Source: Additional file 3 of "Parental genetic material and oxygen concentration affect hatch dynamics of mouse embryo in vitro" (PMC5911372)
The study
The authors culture mouse preimplantation embryos (B6C3F1) in vitro, either fertilized or parthenogenetic, and ask how parental genetic material, oxygen concentration and the state of the zona pellucida (the glycoprotein shell around the embryo) bear on hatching, the escape of the blastocyst from that shell.

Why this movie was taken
It follows parthenogenetic embryos, made by activating unfertilized oocytes with SrCl2 and cytochalasin D, so no sperm has crossed the zona; this one was not artificially drilled. A companion movie shows fertilized embryos. Un-hatched blastocysts, cultured for about 96 h, were placed four to a 2 µL drop of HKSOM medium under oil in a glass-bottom dish at 37 °C and filmed on a Zeiss inverted microscope. The images are greyscale transmitted light with no fluorescent marker, in a single panel. No clock or scale bar is visible in the frames supplied, and the frame interval is not given. The last frame is much darker than the first, possibly a video fade (unsure).

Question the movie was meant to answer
How do a parthenogenetic blastocyst and its zona pellucida change over time in culture?

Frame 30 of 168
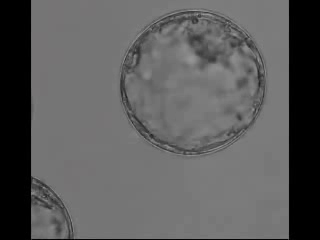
This parthenogenetic blastocyst is fully expanded and still enclosed: its trophectoderm, the outer epithelium, is stretched into a thin layer pressed against a thinned zona pellucida that shows no visible breach in this focal plane. The darker, blurred cell cluster on one side is probably the inner cell mass, slightly out of focus, and the rest of the interior is mostly blastocoel fluid. A neighbouring embryo, partly in view, also lies within its zona.

In mouse blastocysts generally, trophectoderm Na⁺/K⁺-ATPase drives ions inward, water follows partly through aquaporins, and tight junctions seal the cavity. The resulting pressure stretches the elastic glycoprotein shell, often with intermittent collapses and refilling; proteases from the embryo are thought to weaken it until the trophectoderm squeezes out.

Here both genome copies are maternal, since cytochalasin D retains the second polar body's chromosomes, so paternally expressed imprinted genes should be largely silent. The zona also lacks any sperm-made penetration slit. The movie therefore tests whether expansion alone, in an undrilled shell, leads to escape. The round outline and flattened cells suggest the embryo is under pressure now, but one frame cannot show whether it is still swelling, holding steady or about to collapse.

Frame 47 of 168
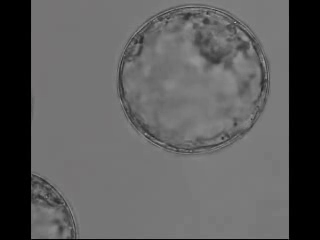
The blastocyst is still swelling, which settles the question left open at frame 30. The embryo and its zona widen together by roughly 3 to 4% in diameter, gradually and without a collapse. If the embryo stays near-spherical, that is about 10% more volume. The partly visible neighbour's edge also advances, farther than the cells inside it, consistent with expansion plus some drift.

Net fluid entry into the blastocoel probably still outpaces leakage, so the trophectoderm's tight junctions appear to be holding. The trophectoderm stays pressed against the zona around most of the circumference, so each increment of fluid stretches both layers. The shell yields almost as a whole. The exception is a shallow kink below the inner cell mass, faint at frame 30 and clearer now, where the margin pushes out slightly beyond the neighbouring shell curve and the zona's fine double contour is hard to follow. The shell may be locally thinner or weaker there, though a cell lying slightly out of focus could look similar. No open gap is resolved. Elastic stretch alone could explain the overall widening; proteolytic softening may contribute but cannot be seen.

The probable inner cell mass stays attached to the same side. Its sharper outline more likely reflects a slight focus shift or roll than growth.

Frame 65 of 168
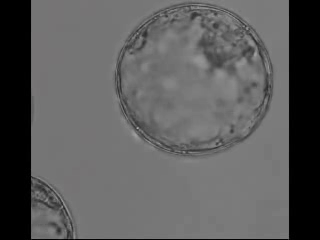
The blastocyst keeps inflating inside its shell. Its mean diameter rises by about another 3 to 4%, slightly more along one axis, in small increments with no collapse. Blastocoel filling therefore probably still exceeds leakage, and the zona continues to yield as the trophectoderm presses on it.

The shell does not yield evenly. The sector below the inner cell mass bulges a little farther, now by roughly one to two percent of the embryo's diameter beyond the shell curve beside it, and it meets that curve at a distinct kink. The zona's double contour stays blurred there but remains crisp beside it. Local thinning is a plausible cause, and an incipient breach is possible, but no free edge or separate protruding cell is resolved.

The probable inner cell mass, a peripheral cell cluster and small granules near the opposite wall all turn the same way by several degrees, and the kink and marks on the zona appear to turn too. The embryo thus seems to roll as a unit rather than rearrange its cells, probably passively on the dish. This also explains the changing detail in the inner cell mass.

The neighbour's edge advances until about frame 59, then retreats past its starting point by frame 65. Its internal cells and its shell move back together, so this is mostly displacement rather than loss of blastocoel fluid.

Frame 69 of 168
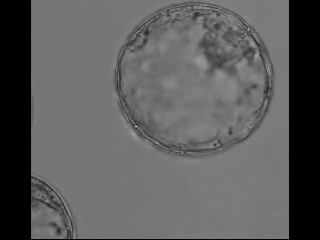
The blastocyst is still inflating inside the zona, by about half a percent in diameter. That is small, but it matches the pace of the preceding frames, so there is no sign that swelling has stalled or that the cavity is leaking. The trophectoderm stays flattened against the shell around most of the circumference. The sector below the inner cell mass keeps its slight outward bulge and blurred shell contour, without an open gap or a separate protruding cell in this plane. It remains the likeliest weak point, although that is inferred only from its shape.

The embryo keeps turning in the same direction by about one more degree. Small marks on the zona, the probable inner cell mass and the granules near the opposite wall move together, which supports rolling of embryo and shell as a unit. The changing detail within the inner cell mass therefore gives no clear evidence of cell rearrangement.

The neighbour's edge is nearly stationary and its cells still fill its shell, so it has not collapsed.

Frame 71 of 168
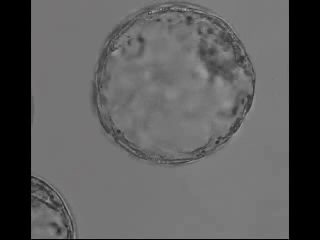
The blastocyst shifts abruptly by roughly an eighth of its diameter while the neighbour stays still, so the embryo itself moved rather than the stage. The probable inner cell mass and the opposite peripheral cells move much less relative to the dish and end up displaced toward the inner cell mass side of the moving outline, as expected if the embryo rolled over its lower surface. This roll is far faster than the earlier slow turning.

The blastocoel has not collapsed; the outline is even slightly larger, although a new optical section could contribute. The trophectoderm now looks thicker and uneven, with dark cell patches along the wall below the inner cell mass. There the margin is slightly angular and the zona's double contour gives way to a single line, while it can still be followed over the inner cell mass. A blurred outer rim appears on the opposite side.

This is on the same side as the sector that bulged beforehand, so sudden local failure of the stretched zona is now a serious possibility: release of tension at one place would jolt the embryo. In the study's drilled parthenogenetic embryo, break-out at a new site likewise shows as an abrupt distortion and shift within a few frames. A passive roll to a new view explains some of the same features, and no torn edge or clear protrusion is visible, so hatching is not established.

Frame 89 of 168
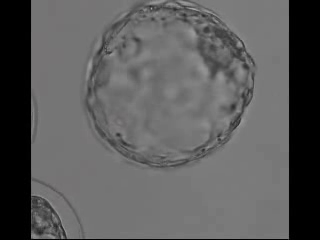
The neighbouring blastocyst suddenly loses its turgor. It fills its shell at frame 80, but at frame 81 its cells have already pulled well away, leaving a wide perivitelline space. Blastocoel fluid probably escaped through a transient failure of the trophectoderm seal, perhaps with contraction of the layer. Its thin zona stays wide and smooth, so the stretch does not recoil promptly. No clear refilling is evident by frame 89, since embryo and shell advance almost together, as in drift.

The main blastocyst does not collapse; it gradually enlarges by roughly 3 to 5% across, so this is not a dish-wide response. Opposite the inner cell mass, the zona separates as a smooth rim outside the trophectoderm, probably the blurred rim noted at frame 71. Near the inner cell mass, the margin becomes angular and scalloped, with no clear zona outside it. Cells may be bulging through a breach, relaxing the shell elsewhere. This strengthens the case for early hatching, but no torn lip is resolved, and tilt or local folding remains possible.

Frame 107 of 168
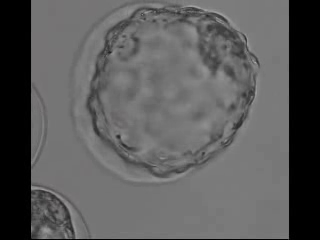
The main blastocyst is now very probably hatching: its zona is slipping away on the side opposite the inner cell mass. The shell's gap from the trophectoderm grows slowly until frame 101, jumps by frame 104, then reaches nearly a tenth of the embryo's diameter. Blastocoel loss cannot explain this, because the embryo stays as wide or slightly wider and its internal landmarks barely move. The zona is instead displaced around it, fading into the embryo's margin on either flank, while the inner cell mass side protrudes beyond the shell's projected curve. Trophectoderm cells bulge individually, as expected once a taut shell stops flattening them. This makes tilt or folding alone less likely, although no torn edge is resolved.

The visible shell also opens out: its arc becomes flatter, and it now spans nearly a fifth more than the intact shell did at frame 69. A torn shell spread by the embryo leaving it would look like this, whereas a recoiling shell would tighten. Embryo expansion through a wide breach is therefore the likelier drive, with the caution that the shell is out of focus.

The neighbour's cells approach part of their shell, suggesting partial blastocoel refilling, though a shift within the shell could contribute.

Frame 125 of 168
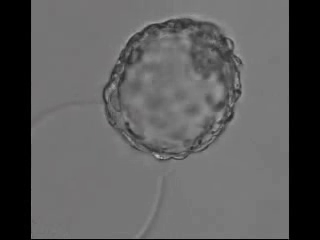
The blastocyst has now hatched almost completely, then loses blastocoel fluid. At frames 109 and 110 the zona is still sliding away; its outline on the far side is stepped and interrupted, and a short edge or fold shows near its lower flank, perhaps part of the torn margin. By frame 111 most of the shell lies beyond the embryo, while the inner cell mass barely moves, so the shell is mainly what shifts. The collapsed neighbour is displaced the same way in that step, perhaps pushed by it. As the embryo narrows, one end of the zona's arc stands clear of it by frame 125, the best evidence yet for a wide opening; the other still meets the embryo in projection, so complete separation is unproven.

Shrinkage starts as the shell comes off, around frames 111 to 113, is brisk until about frame 117, slows, then quickens after frame 122. It totals nearly a fifth of the diameter, or over 40% of volume if near-spherical. The trophectoderm thickens and bulges as stretch relaxes. Losing confinement alone should not shrink the embryo, so junctional leakage or cortical contraction probably contributes.

The emptied shell draws in too: its visible arc tightens by about a tenth between frames 111 and 125. Elastic recoil after release would do this, although a tilting shell cut at another level could contribute.

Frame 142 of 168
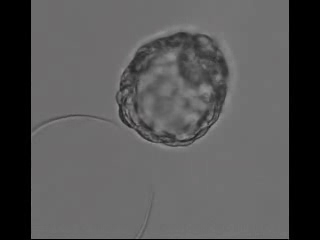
The naked blastocyst undergoes a rapid partial collapse, then holds its smaller size. Its diameter falls by about 6% to frame 129, drops by a further seventh in the single step to frame 131, then stays nearly level to frame 142. The overall loss of about a fifth removes nearly half the volume if the embryo is near-spherical.

The cavity shrinks most, while the trophectoderm thickens and the inner cell mass becomes a denser, rounder cluster of similar width. This points to blastocoel fluid loss rather than cell loss. All sides draw in, consistent with a brief failure of the epithelial seal plus elastic or actomyosin recoil. The persistent cavity suggests the leak has resealed or fluid pumping now balances it, but no refilling is visible.

The zona shifts farther away, tightens by a few percent more by frame 131 and then keeps a steady curve, without cells inside the visible part. Its sharper outline from frame 131 shows a focus change, so that last tightening is uncertain. Its upper arc still meets the embryo in projection, but the broad gap between its limbs strengthens the case for complete or nearly complete escape. The gap's edges could still be partly out of focus.

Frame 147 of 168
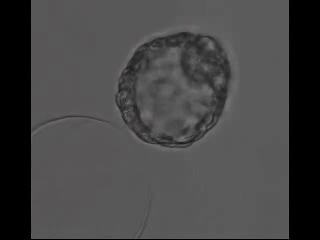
The naked blastocyst has probably stopped losing fluid and begun to refill slowly. Its width grows by about 2% and its height by about 1%, roughly 5% more volume if near-spherical, a gain close to the measurement limit. The inner cell mass keeps its compact form but shifts slightly outward with the wall behind it, as cavity expansion would predict. Slow pumping through a resealed trophectoderm is the simplest explanation, though a small tilt could contribute.

The scalloped margin opposite the inner cell mass smooths out, mostly by frame 145. Rising tension or renewed cell–cell cohesion could flatten these bulges, but that wall stays thick, so strong restretching has not occurred; a focus shift could also sharpen it. The darkening affects the empty background too, so it does not indicate cell death.

The zona drifts slightly farther away, keeping its wide curve and the broad gap between its visible limbs. The embryo is no longer pressing on it, so this movement is probably passive.

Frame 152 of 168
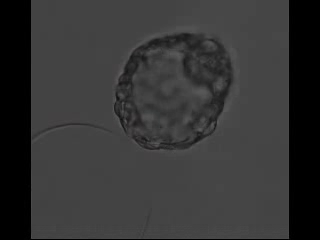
The naked blastocyst keeps refilling slowly: it widens by roughly 3% but lengthens by only about 1%, perhaps 5 to 8% more volume if near-spherical. Most of this appears as a small step at frame 149, and little changes afterwards. The cavity broadens and the trophectoderm beside its upper flank looks thinner, as expected if ion-driven water entry exceeds leakage through a resealed epithelium.

The embryo probably also tilts in that step. Cells opposite the inner cell mass slide along the margin farther than the inner cell mass itself moves, and a different section of the lower wall comes into view, so part of the widening could be projection.

Individual trophectoderm cells bulge again along that far side. This weakens the earlier suggestion that rising tension had smoothed them; tilt or focus was the likelier cause. Tension is probably still low.

The zona drifts farther away and more of its outline fades, so the apparent widening of its gap may partly reflect focus or darkening.

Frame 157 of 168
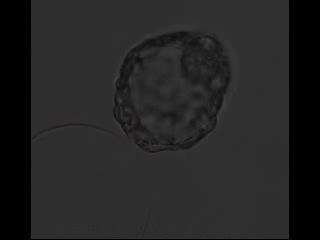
The naked blastocyst turns and may gain a little more fluid. It lengthens by roughly 4% while its width barely changes, with most of the change around frame 155. That is at most a few percent more volume, and rotation of an oval outline could explain some of it, so continued slow refilling remains probable but unproven. There is no second collapse, so the trophectoderm still holds its reduced cavity.

The inner cell mass moves up one flank while cells on the opposite wall slide the other way, a turn of about 3 to 4 degrees. New dark patches appear across the cavity's lower part in the same step. They are probably trophectoderm above or below the focal plane, so they need not mean new cells. The wall stays thick and lobed, so restretching remains weak.

The empty zona hardly moves and keeps its wide curve. Its upper arc is traceable slightly closer to the embryo, supporting the caution that fading exaggerated the earlier gap.

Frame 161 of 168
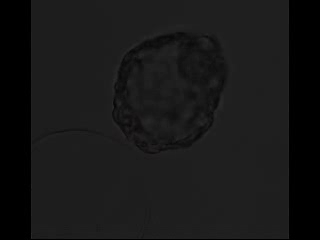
The naked blastocyst shows no further refilling. Its length stays the same and its width falls by only 1 to 2%, too little to call a new leak when its inner cell mass side is blurred and fading. Fluid pumping and leakage are probably near balance, and the continued refilling suggested through frame 157 gains no support here. The inner cell mass and its adjacent wall shift slightly toward the cavity while the opposite wall moves a little outward, so the embryo mainly drifts or tilts. The trophectoderm remains thick and lobed, a sign that tension is still low.

The empty zona is what moves most. After frame 158 its upper arc slips away by roughly 5% of the embryo's diameter without losing its broad curve. The embryo does not follow, which strengthens the case that little or nothing still holds them together, although the arc's end still approaches the embryo's flank in projection. The drift is probably passive. Overall darkening hides fine cell detail, so cell health cannot be judged.

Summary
This parthenogenetic blastocyst outgrew its zona and escaped. From frames 30 to 69, blastocoel filling, presumably driven by ion pumping across a sealed trophectoderm, widened embryo and shell together by about 7%, with no collapse and no sign of slowing. Throughout, one sector of the margin below the inner cell mass bulged slightly at a kink, possibly a weak place in the shell. An abrupt shift at frame 71 may mark local zona failure on that side, but no tear was resolved. By frame 89 the zona was separating opposite the inner cell mass while the inner cell mass side bulged. The shell slid away through frames 101–111, and the embryo kept or slightly increased its width until about frame 109, so expansion rather than shrinkage probably drove escape. The naked embryo then lost fluid, beginning as the shell came off and ending with a sharp drop between frames 129 and 131. By then it was about a third narrower than at frame 107, roughly 70% less volume if near-spherical. Slight refilling around frames 142–157 is probable but could be tilt; none followed by frame 161. The neighbour collapsed separately inside its shell between frames 80 and 81.

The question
The movie answers the question partly: clearly for the overall sequence in one embryo, poorly for mechanism. An undrilled zona with no sperm-made slit stretched (frames 30–69), separated from the embryo (89–111) and was left as an apparently empty shell (125–161). Sperm entry and artificial drilling are therefore not required for escape in this embryo. The manner also differs from the fertilized companion movie, where the blastocyst squeezes through a narrow opening as a dumbbell; here no neck is seen and the shell opens widely. The breach itself was never seen forming, complete detachment is unproven because the shell's arc still approaches the embryo in projection, and pressure cannot be separated from proteolytic softening. Without a frame interval, rates are unknown. One embryo of each kind cannot give hatching frequency or show how parental genome or oxygen matters; counts are needed.

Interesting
First, the shell opens and then partly recoils. Its visible arc spans nearly a fifth more at frame 107 than at frame 69, then draws back by frames 131–142 to about its frame 69 width, still wider than at frame 30. The late stretch looks elastic, while the earlier stretch may have become permanent through plastic yielding or proteolysis; an embryo-derived tryptase is needed for mouse hatching in vitro (PMC1713233). I am moderately confident, as focus and tilt limit measurement. Deflating blastocysts by puncture, with and without protease inhibitors, and measuring recoil would test this.

Second, the embryo emerges on the inner cell mass side (frames 89–111), the side where the margin had already bulged. Polar trophectoderm could weaken or push on the shell locally, or chance could set the site; in naturally hatching mouse blastocysts the site is not evenly distributed relative to the inner cell mass (PMC7015891). Confidence is moderate for the side, low for cause. Mapping breach sites in three dimensions with a labelled zona and lineage reporters in many embryos would test it.

Third, the large collapse follows escape, and refilling is weak (frames 111–161). Lost confinement may let the epithelium overstretch and leak, or contractility may rise; poor embryo health or imaging stress is also possible. Confidence is high for shrinkage, low for cause. Fluorescent dextran, junction and myosin reporters, and less-illuminated controls would discriminate.

